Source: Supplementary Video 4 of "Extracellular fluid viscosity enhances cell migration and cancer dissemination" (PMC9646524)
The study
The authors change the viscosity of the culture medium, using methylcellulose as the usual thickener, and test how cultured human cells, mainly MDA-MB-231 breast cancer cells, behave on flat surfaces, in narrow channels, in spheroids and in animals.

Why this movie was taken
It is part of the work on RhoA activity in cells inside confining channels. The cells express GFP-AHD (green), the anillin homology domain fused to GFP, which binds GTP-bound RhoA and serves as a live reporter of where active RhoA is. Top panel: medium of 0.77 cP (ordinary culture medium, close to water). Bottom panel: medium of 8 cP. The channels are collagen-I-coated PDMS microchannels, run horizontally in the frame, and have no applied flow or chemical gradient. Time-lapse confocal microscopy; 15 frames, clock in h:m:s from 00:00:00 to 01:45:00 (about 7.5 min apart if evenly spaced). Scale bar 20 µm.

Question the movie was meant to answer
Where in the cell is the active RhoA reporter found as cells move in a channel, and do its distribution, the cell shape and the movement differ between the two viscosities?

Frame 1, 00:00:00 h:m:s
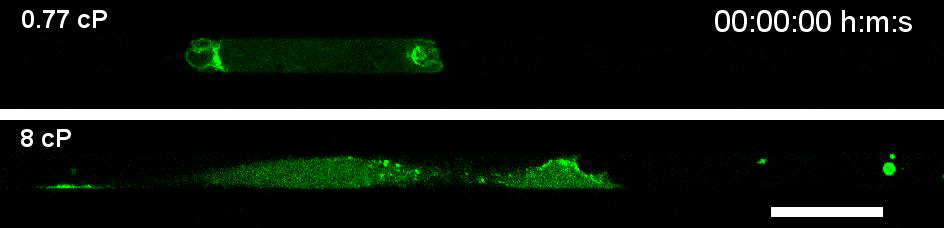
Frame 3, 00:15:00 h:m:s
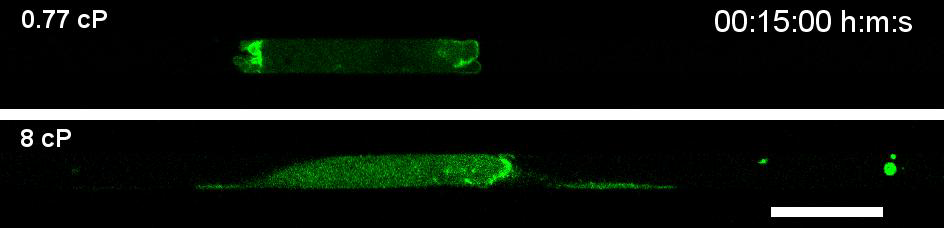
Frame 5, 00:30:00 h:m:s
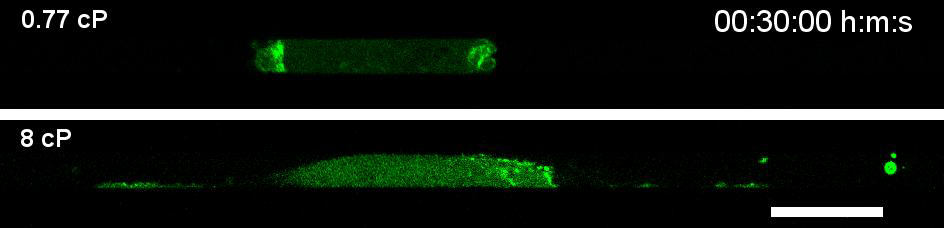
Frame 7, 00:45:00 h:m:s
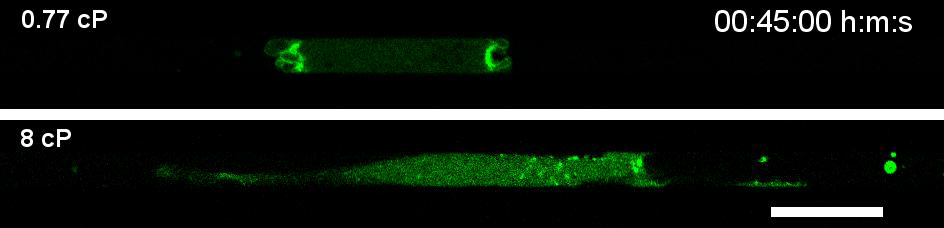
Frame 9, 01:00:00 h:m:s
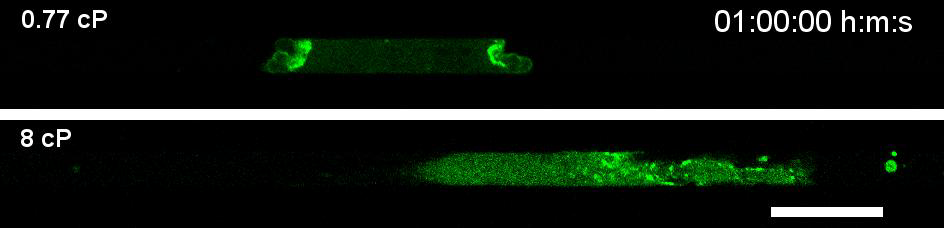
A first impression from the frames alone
The cell in thicker medium travels farther and lacks the lasting polar RhoA-reporter bands of the blebbing cell. Seen: the 0.77 cP cell keeps GFP-AHD bands at its poles, the rear one in every frame, and creeps as a blebbing plug. The 8 cP cell has mostly diffuse reporter, passing front arcs and internal granules, no lasting rear band, and lamella-like wall protrusions, yet its rear moves roughly twice as far. Thicker fluid should add resistance, so passive drag alone would predict the reverse. Inference: viscosity may shift a confined cell from bleb-based to adhesive, protrusion-led movement by moving active RhoA away from stable poles. One cell per condition cannot show cause.

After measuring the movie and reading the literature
Thicker medium: faster cell, no rear RhoA band
In this movie one breast cancer cell squeezed in a channel moves a little over twice as far in thicker fluid, with lamella-like extensions and no lasting active-RhoA band at its rear, while one cell in ordinary medium blebs and keeps the signal at both ends; the source paper already reports this difference in many cells.

This movie holds one cell per viscosity, so it cannot show cause; medium exchange on the same cell was not done, and the authors told reviewers it was unfeasible in these channels. Within that limit the first reader's description holds.

Seen in ordinary medium: a blebbing plug whose active-RhoA reporter is concentrated at both ends in 15 of 15 frames, 2.27 times mid-body at the rear and 2.15 at the front. The front band lasts as long as the rear one. Seen at 8 cP: a tapered cell with lamella-like wall extensions, whose rear body averages 0.69 times mid-body and has no bright patch in 15 of 15 frames. Over 1 h 45 min its rear moved 52-60 µm against about 24 µm, a ratio of 2.2-2.5. Fixed debris rules out drift, and body widths of 35 and 32 px rule out a large scale mismatch.

Two measurements narrow the claim. The 8 cP trailing extension carries bright spots in 2 of 15 frames, and the mean at the leading tip exceeds mid-body in 0 of 15. Small bright patches occur near the body front in 9 of 15 frames, and much of the front-half signal is granular. So the movie shows loss of the lasting rear band clearly and front enrichment only weakly. The 8 cP body also displays about 2.5 times brighter, which is why only within-cell ratios are used.

None of the four other movies opened contains confined reporter cells, so repetition rests on the paper. Its text states the contrast and cites this video. Fig. 3e,f plots it with n≥33: about 2 at both ends at 0.77 cP, about 1 at the rear and 2 at the front at 8 cP. FLIM and phospho-myosin agree, migration modes are counted, and speed rises with three thickeners. Most of the tests the reader proposed are therefore already there.

The interpretation is partly supported. The shift to adhesive, protrusive migration is in the paper's data: losing ARP2/3 or β1-integrin restores blebbing at 8 cP. That moving RhoA away from stable poles drives the shift is not shown. The authors keep RhoA high at the front and place it downstream of NHE1, TRPV4 and ARP2/3.

The nearest other paper I opened finds RhoA activity at both ends of blebbing confined cells, varying confinement rather than viscosity. What is left is the intermittent front signal of one cell, which focus, vesicles or sampling could explain. The finding is real, ordinary for this paper and already published.

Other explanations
Probabilities with the main one are for the chief explanation of this pair. 
1. Chance choice of two cells in different modes, about 0.09. For: n = 1 each; about 20% of cells show the minority mode at either viscosity (ED Fig. 2b). Against: the populations differ in the same direction. 
2. Expression, display gain or focal plane hides a rear band at 8 cP, about 0.04. For: the body displays 2.5 times brighter, thin extensions may lie partly out of focus, no membrane marker. Against: within-cell rear ratios differ strongly (0.69 against 2.27), and FLIM and pMLC agree. 
3. Thickener effect other than viscosity, about 0.01. Against: two other polymers raise speed too (ED Fig. 1e,f). Not tested with AHD in the figures opened. 
4. Drift or scale mismatch, about 0.01. Against: fixed debris and body widths of 35 and 32 px.

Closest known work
PMC9646524 (source, opened): same contrast, reporter and video, with population data. Left as new: nothing beyond the frame-by-frame timing in one cell. 
PMC12404997 (opened, passages): blebbing confined cells have RhoA activity at both leading and trailing edges, as the 0.77 cP cell here; it varies confinement, not viscosity, and its text cites the source. 
PMC10802709 (its preprint) and PMC5051935 (Dictyostelium switching towards blebs in resistive settings): seen in search only, not opened.

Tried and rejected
Drift (debris fixed), threshold choice (four), repeated frames, saturation, and channel-width scale mismatch. My first body-only count missed the trailing wall extensions; re-measuring found >2x spots there in 2 of 15 frames, so the claim is narrowed to no lasting rear band. A steady front band at 8 cP was tested and rejected (tip mean above mid-body in 0 of 15). Absolute brightness was not compared because gain or expression differs. The search for earlier viscosity and motility work returned nothing relevant, so precedents before 2022 are not established.

